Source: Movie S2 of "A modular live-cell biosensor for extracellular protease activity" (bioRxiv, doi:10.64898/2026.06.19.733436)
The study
The authors build a genetically encoded sensor for proteases acting outside the cell. It is a membrane-spanning protein with mEGFP on the outside, a cleavage site for TEV protease (TEVp), a neuregulin-based core including the transmembrane domain, and the red fluorescent protein FusionRed (FR) on the inside. The core carries a site for the cell's own intramembrane protease, γ-secretase.

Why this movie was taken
It is part of the optimisation of the sensor. Live cultured human cells (HEK293T, according to the methods) express one of three designs, one per row: Biosensor 1.0 (initial design, top), an extra nuclear localisation signal (NLS) at the C-terminal end ("Terminal NLS", middle), or an extra NLS just after the juxtamembrane domain ("Internal NLS", bottom). Columns: overlay (mEGFP cyan, FR magenta), mEGFP alone, FR alone. All rows receive 20 U recombinant TEVp at time 0. Spinning-disk confocal; the printed clock runs from -10 to 94 min, about 2 min per frame. Scale bars 10 µm.

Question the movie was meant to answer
Where in the cells are the mEGFP and FR signals before and after TEVp is added, and does this differ between the three designs?

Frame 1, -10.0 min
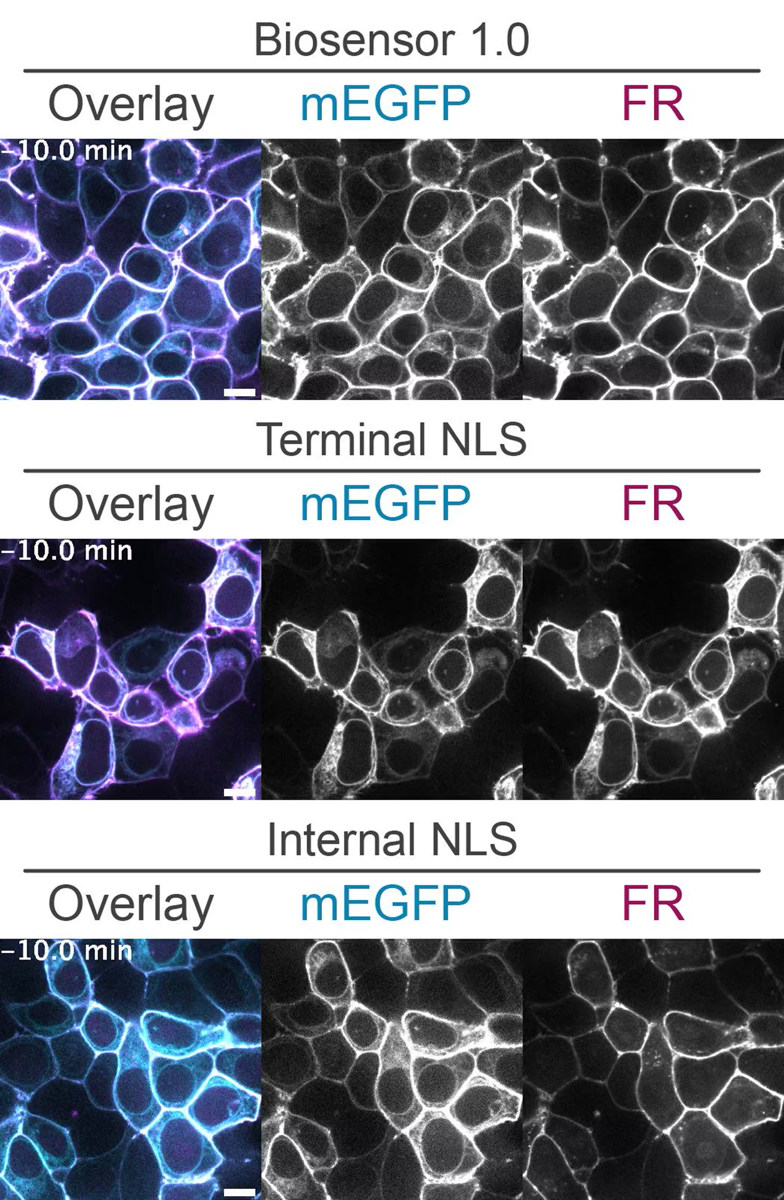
These HEK293T cells are making a membrane-spanning sensor modelled on how neuregulin and Notch signal. Normally a protease outside the cell sheds the ectodomain, and γ-secretase, whose nicastrin subunit excludes long ectodomains (PMC6756091), then cuts the remaining stub within the membrane and frees the intracellular domain. Here TEVp should act as the sheddase: mEGFP would leave the surface, and FR would be released inside, free to enter the nucleus. The two added NLS versions test whether placing an import signal at the C-terminus or beside the membrane improves that last step.

Before TEVp, most of the sensor looks intact. In all three designs mEGFP and FR trace the same cell borders, and most nuclei are dark in both channels; a few Internal NLS nuclei show a faint FR haze, possibly low basal cleavage. In Biosensor 1.0 and Internal NLS cells, mEGFP also marks an ER-like network and nuclear rim where FR is weak, probably young sensor whose slower-maturing FR lags behind. Several Terminal NLS cells carry both markers in this network and on sharp nuclear rims. FR has had time to mature there, so some of this sensor is probably held inside, mis-trafficked by the exposed NLS, rather than simply passing through; high expression may add to it. Scattered FR-rich puncta are probably endosomes or lysosomes, whose acidity dims mEGFP more than FR. Expression varies widely between cells.

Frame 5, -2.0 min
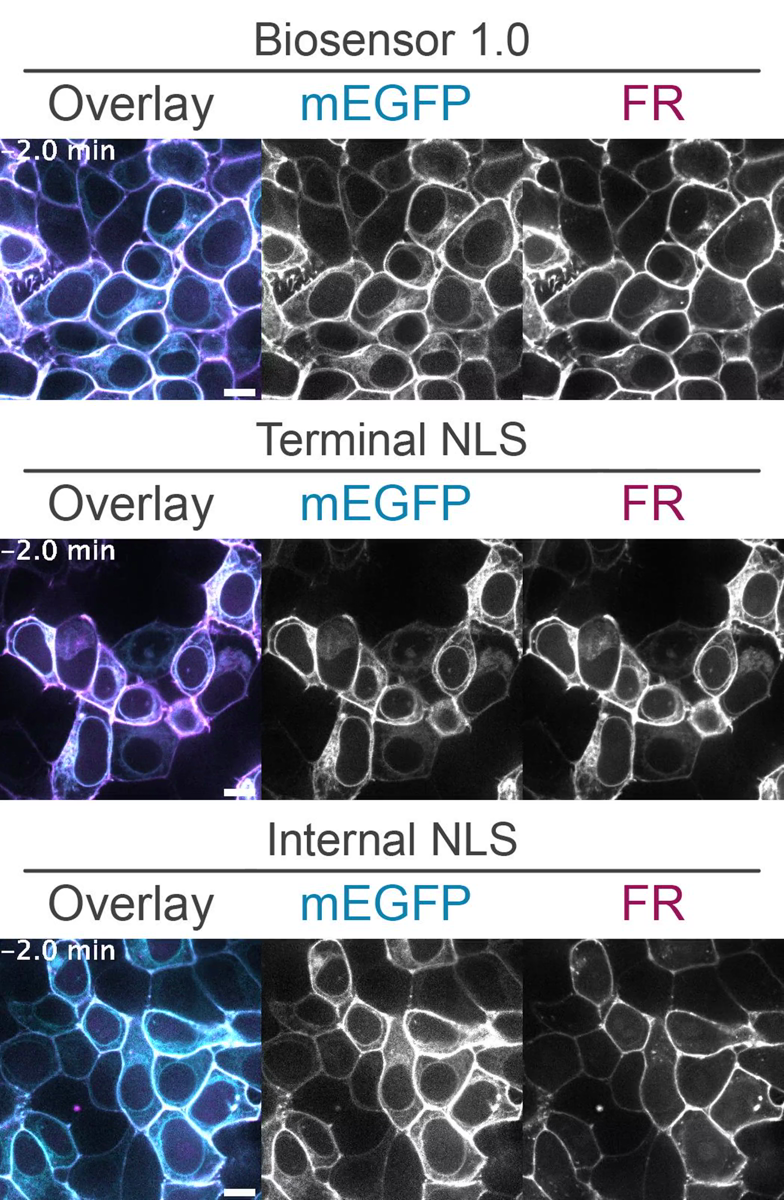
The sensor is holding a steady baseline in all three designs: over these 8 minutes without TEVp, the cells show no clear net loss of mEGFP from their borders and no build-up of FR in their nuclei. Neither imaging nor any proteases already in the culture is therefore driving obvious cleavage on this timescale. New sensor reaching the surface and old sensor leaving by endocytosis are probably near balance. The ER-like network also persists, most strongly in the Terminal NLS cells; TEVp added outside should not reach that pool directly.

The faint FR haze in some Internal NLS nuclei has not grown, but it has the form of a nuclear disc with a brighter nucleolus-like spot, which mEGFP lacks. Blurred membrane would not draw that pattern, so a little FR fragment is probably already free in these cells, with slow basal release offset by loss.

The cells themselves stay active. One Biosensor 1.0 cell is rounded, shows no nuclear rim and is now lengthening, as expected for a cell in mitosis. Others remodel finger-like edges beside a gap, probably through actin turnover, and FR-rich puncta change position as expected for moving endosomes.

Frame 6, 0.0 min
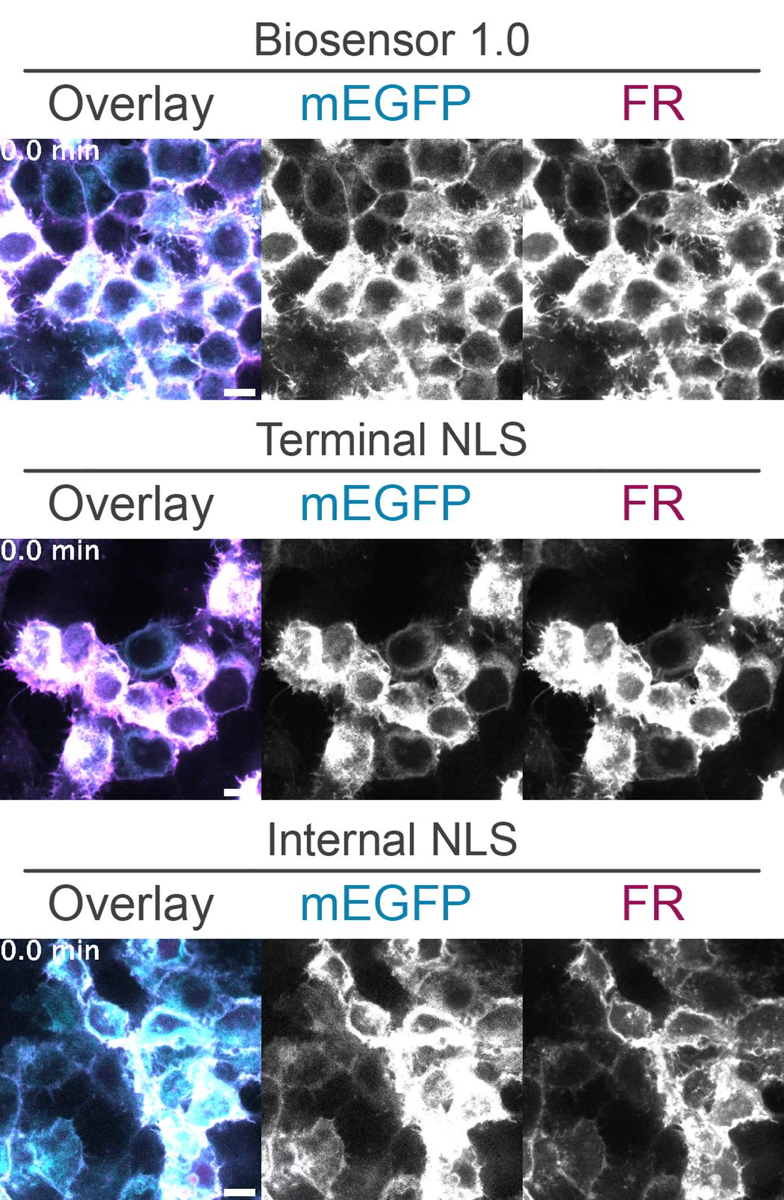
TEVp has just arrived, but the sensor shows no convincing cleavage yet. Instead the cells change appearance abruptly in all three designs: nuclei look smaller and blurred, and broad membrane sheets with thin protrusions come into view. The optical section now lies near the cells' undersides, either because focus dropped or because the cells briefly shrank and pulled in. In the study's companion movies the same change follows TEVp even when the sensor has no cleavage site, is weaker at lower dose and is absent with PBS. It therefore probably comes from adding the enzyme solution, perhaps its osmotic load, and does not depend on cutting the sensor.

This lower plane shows the sensor covering the basal membrane and filopodia-like, probably actin-based, extensions. mEGFP and FR brighten there together, as expected if both ends of the protein are still joined. The haze over some nuclei appears in both channels, so it probably comes from nearby membrane rather than released FR.

Terminal NLS cells have abundant sensor on this surface, so only part of their sensor is held inside. Shedding by TEVp may have begun, but loss of mEGFP cannot be judged against the earlier plane.

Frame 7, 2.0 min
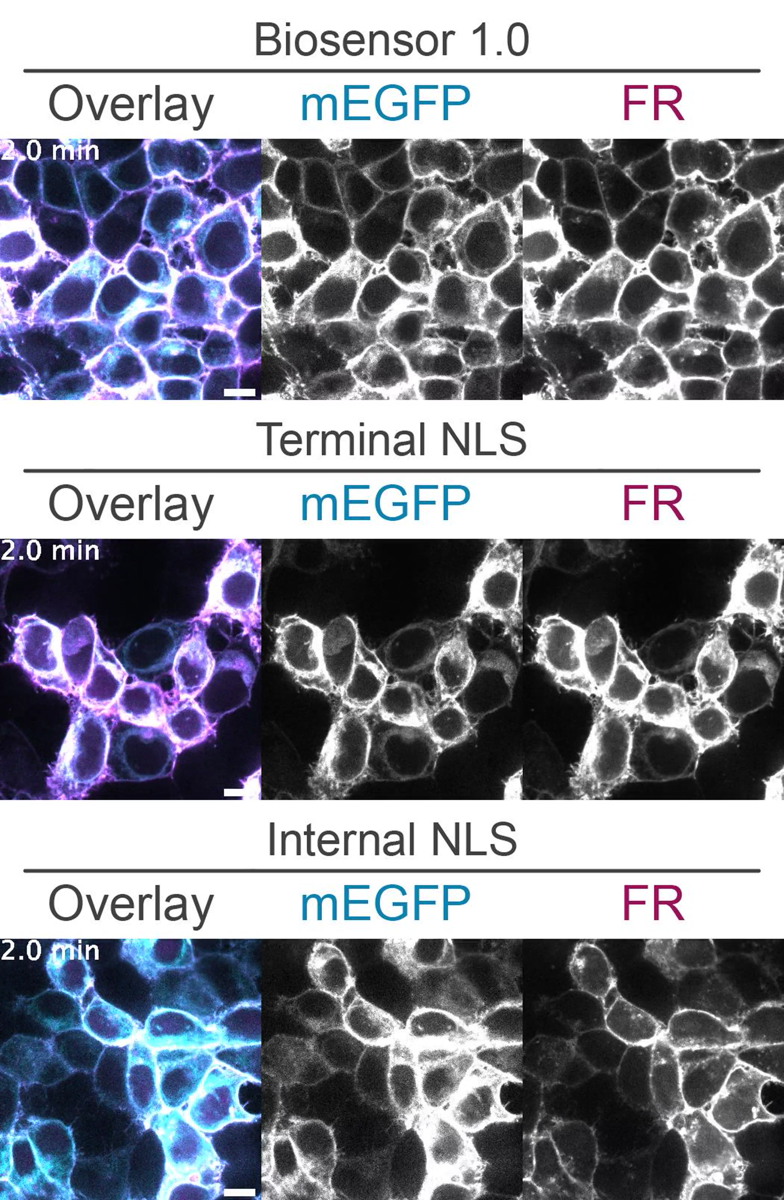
The sensor still looks mostly intact 2 minutes after TEVp. In all three designs mEGFP remains on the cell borders together with FR, and nuclear FR has not risen clearly relative to mEGFP. The cells are only part-way back from the disturbance at 0 min: nuclei are wider again, but basal membrane still blurs many Internal NLS cells, and spiky edges persist around Terminal NLS cells. A gradual return fits recovering cell shape as well as refocusing.

Such a lag is reasonable: TEVp must mix through the medium and is known to be a slow enzyme, and γ-secretase cleavage and nuclear import must follow before FR accumulates. A small early loss of surface mEGFP could still be hidden by the change of plane.

The rounded Biosensor 1.0 cell has now pinched at its middle into two lobes, so it is in cytokinesis. Sensor lines the furrow in both channels, and division proceeds despite the enzyme addition.

Several Internal NLS nuclei show a faint FR haze where mEGFP is darker. Because similar haze preceded TEVp, it probably reflects basal cleavage rather than a response.

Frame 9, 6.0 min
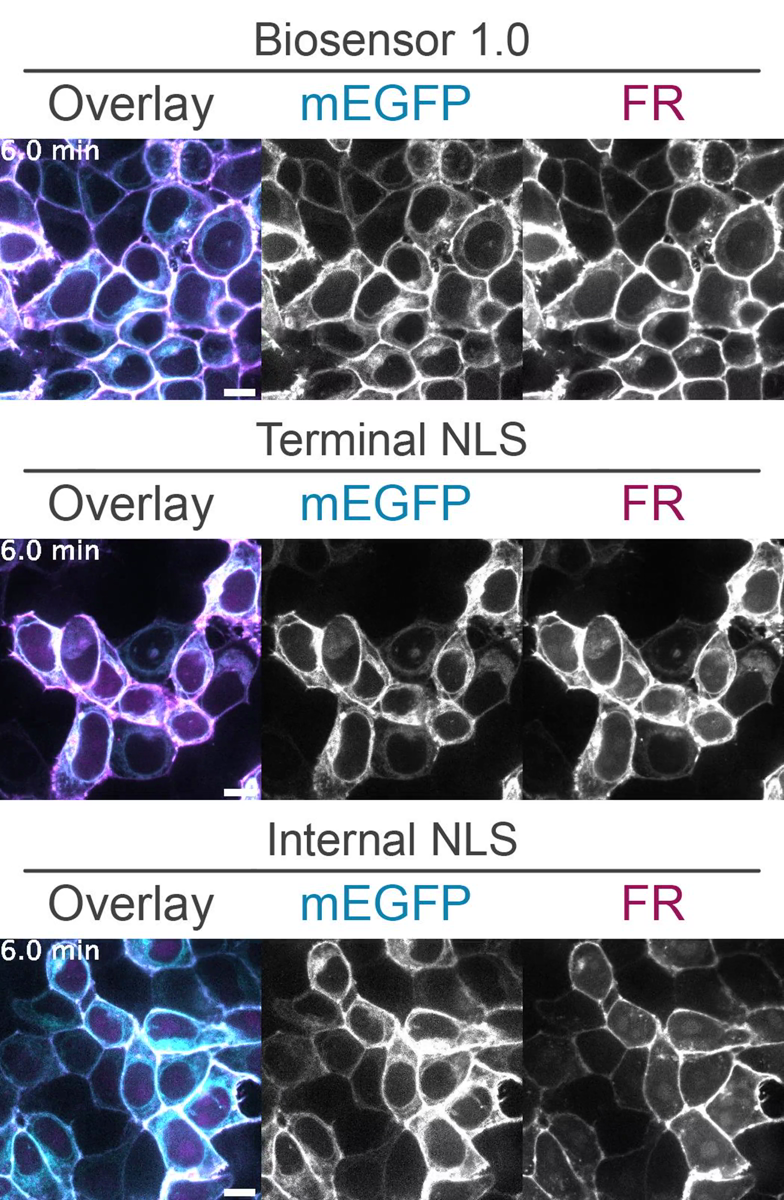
The sensor is now probably being cut. In both NLS designs, FR is beginning to collect inside nuclei while mEGFP there falls. Several Terminal NLS nuclei that were dark in FR at 2 min now carry a diffuse FR signal, and the existing haze in Internal NLS nuclei has strengthened. The cells are still settling, but blurred intact sensor should raise both channels, so the mismatch favours freed FR fragment. This implies that TEVp shedding, γ-secretase cleavage and import can be completed within minutes, at least for a small fraction of the sensor. In a companion movie of a later version of this sensor, nuclear FR likewise appears within about 4 min of TEVp, and γ-secretase inhibitors prevent it.

Biosensor 1.0 nuclei show at most a faint FR rise, so the added NLSs may speed import or retention, although expression differences could also contribute.

Most sensor is still at the membrane: FR stays strong on the borders and mEGFP remains there too, though slightly weaker relative to FR in some Biosensor 1.0 and Terminal NLS cells, as early shedding would predict. The ER-like mEGFP pool persists, as expected if TEVp cannot reach it. The dividing Biosensor 1.0 cell has become two rounded daughters, with sensor on the new borders between them.

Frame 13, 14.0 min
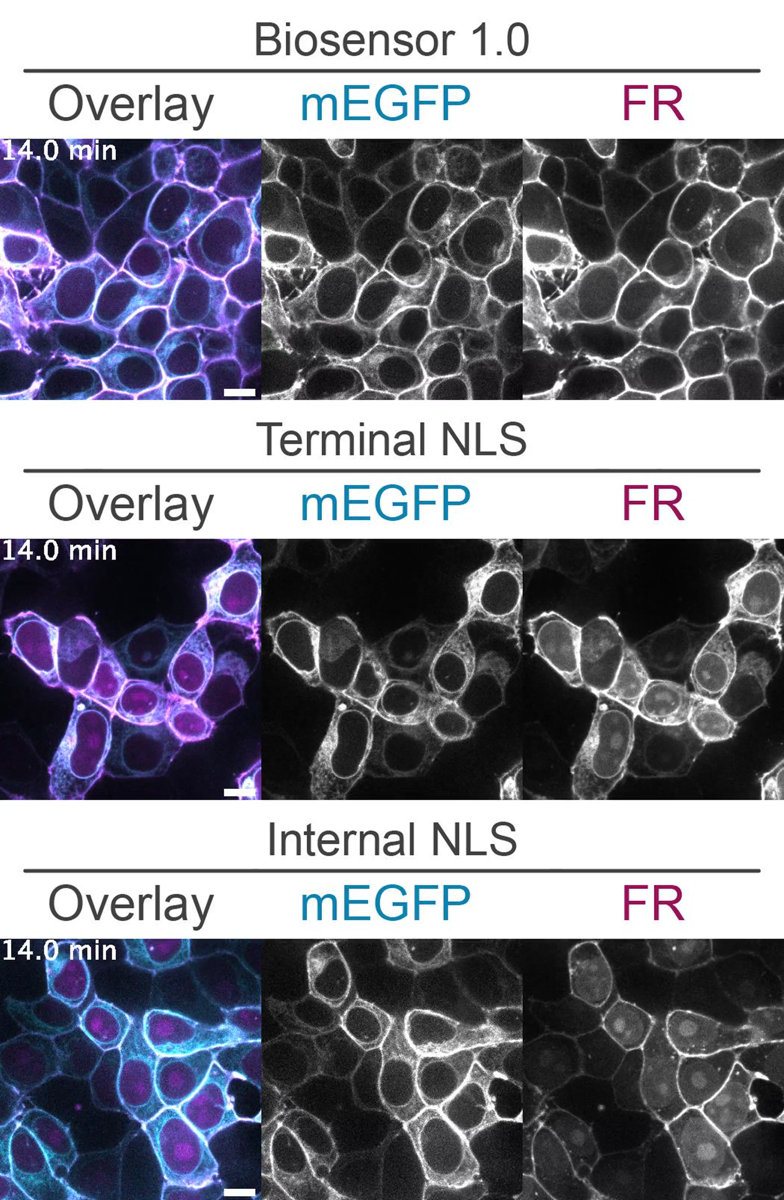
TEVp is now clearly driving the full relay in both NLS designs: FR builds up steadily in their nuclei over these 8 minutes while mEGFP stays excluded. Focus alone would not explain this one-sided rise, so the early cleavage inferred at 6 min is well supported. FR also concentrates in rounded spots inside nuclei, clearest in Internal NLS cells, which are probably nucleoli. In other proteins, basic NLS-like sequences often bind nucleolar RNA or protein, so the added NLS may promote retention as well as import.

Biosensor 1.0 nuclei gain only a slight FR haze, yet its borders lose mEGFP relative to FR. TEVp is therefore probably shedding this design too, leaving FR-bearing stubs at the membrane that await γ-secretase, or freed fragments that enter nuclei poorly.

Shedding remains incomplete, since some mEGFP persists on borders. The ER-like network and nuclear rims also keep mEGFP, consistent with internal sensor being out of TEVp's reach.

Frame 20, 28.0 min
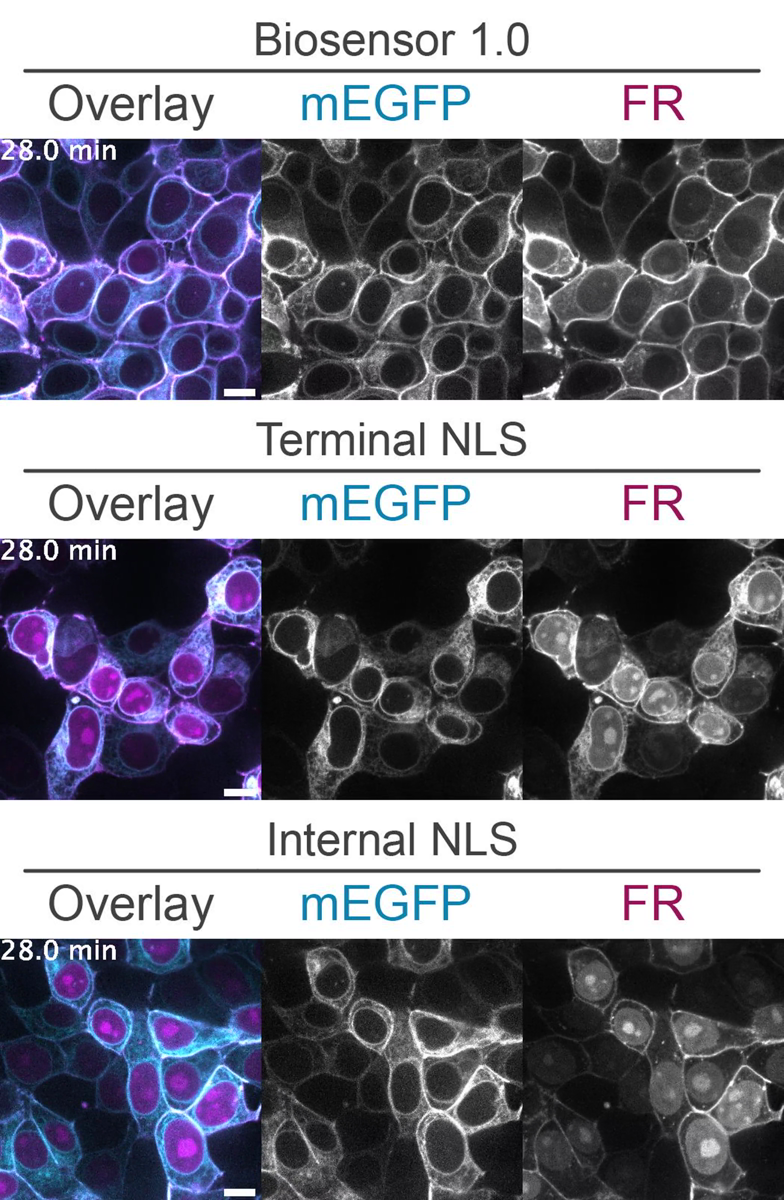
The relay keeps running in both NLS designs, and the nucleus is now a main destination for FR. Nuclear FR rises gradually over these 14 minutes, and the probable nucleoli become its brightest spots, which strengthens the case for retention there. In Terminal NLS cells the borders lose FR as nuclei fill, as expected if γ-secretase is clearing the stubs. A few nuclei there gain FR only weakly, so cells differ, perhaps in surface sensor or γ-secretase activity.

Biosensor 1.0 borders have now lost roughly a third of their mEGFP signal and about a fifth of their FR, while a faint FR haze has risen across nucleus and cytoplasm. Shedding therefore works, and γ-secretase is probably releasing this fragment too, somewhat behind shedding; the fragment spreads without concentrating. Internal NLS borders keep some mEGFP but have lost at least as large a share as Biosensor 1.0, so shedding there is not obviously weaker.

One Terminal NLS nucleus shows a rounded lobe: FR fills it and the mEGFP-marked envelope runs around it, so it is probably a nuclear bulge rather than a vacuole. Other cells have bulges beside the nucleus that lack both markers inside, possibly ER-free blebs or vacuoles.

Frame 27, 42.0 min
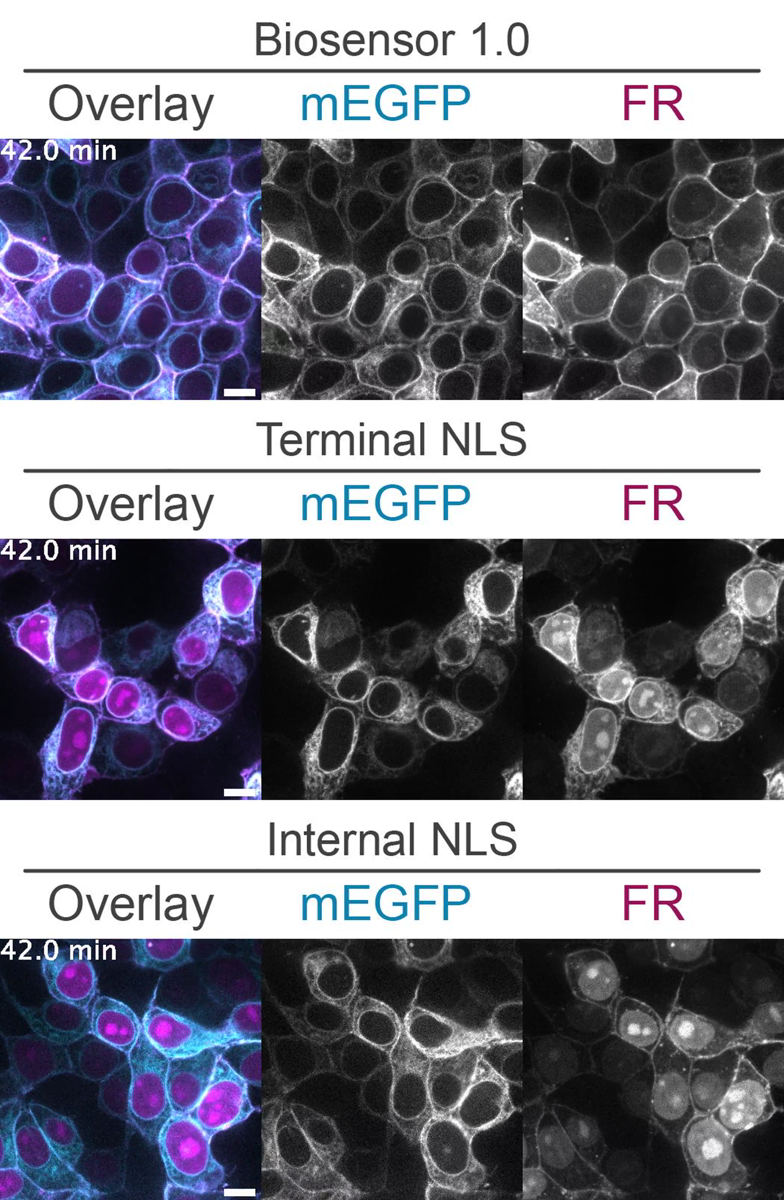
The relay is still running in both NLS designs, now drawing visibly on the membrane pool. Nuclear FR rises further by a similar modest amount in each, and the probable nucleoli stand out more. Internal NLS borders lose FR and mEGFP as nuclei fill, fitting continued shedding, γ-secretase cleavage and nuclear retention. Even dim neighbours show faint FR nuclei, so low expressors probably respond too. In Terminal NLS cells the weakest nuclei also gain a little FR, some with nucleolus-like spots, so they respond poorly rather than not at all. Their ER-like pool stays protected.

Biosensor 1.0 borders lose FR too, now about a third since TEVp, while the haze in nucleus and cytoplasm has stopped rising. γ-secretase probably does release this fragment, but without strong import or retention it does not concentrate, and its degradation may already match its release; endocytosis of stubs could also thin the borders.

The lobe on one Terminal NLS nucleus was gone 2 minutes later and the nucleus kept its FR, so it was a transient shape change, or passed out of the section, rather than cell death. That nucleus now shows short mEGFP-marked indentations at its rim, probably folds of the nuclear envelope.

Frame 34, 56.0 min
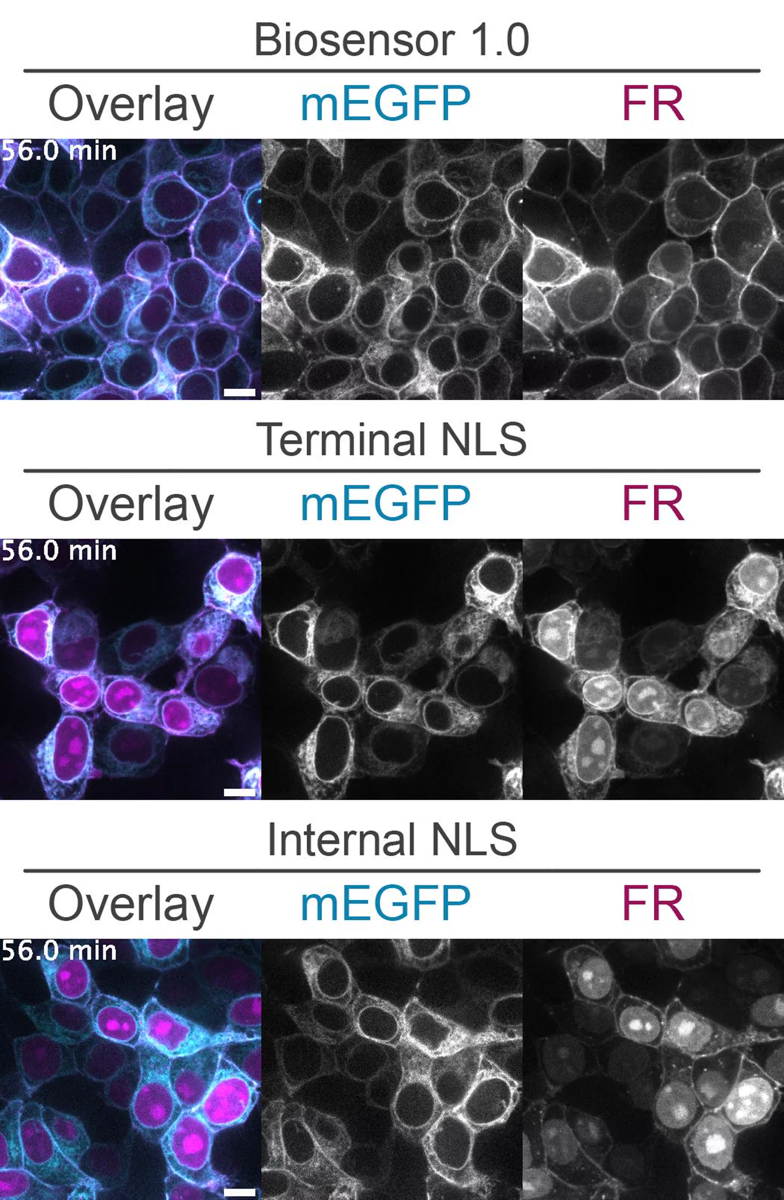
The relay is slowing in both NLS designs: most FR that TEVp made available early has probably already reached the nucleus. Over these 14 minutes average Terminal NLS nuclei hold level, although a few still brighten. Internal NLS nuclei gain slightly on average, led by one bright cell whose nucleus keeps filling, while FR on the borders is now thin. Cells therefore reach their limit at different times, probably according to how much sensor they carry. The brightest nucleoli are near the display limit, which would hide some further gain. The Terminal NLS ER-like network still holds both mEGFP and FR, so intact sensor remaining inside, and trickling to the surface, could feed slow further release. Loss of TEVp activity, or degradation of the fragment balancing import, could also flatten the rise. A few Terminal NLS nuclei remain only faint.

Biosensor 1.0 borders have now lost about 40% of their FR signal since TEVp, without any matching nuclear build-up, and the haze in nuclei is beginning to fade. This fragment is probably released, spreads across nuclear pores without being trapped, and is lost. Rapid degradation is known for some other γ-secretase-released domains (PMC6756091).

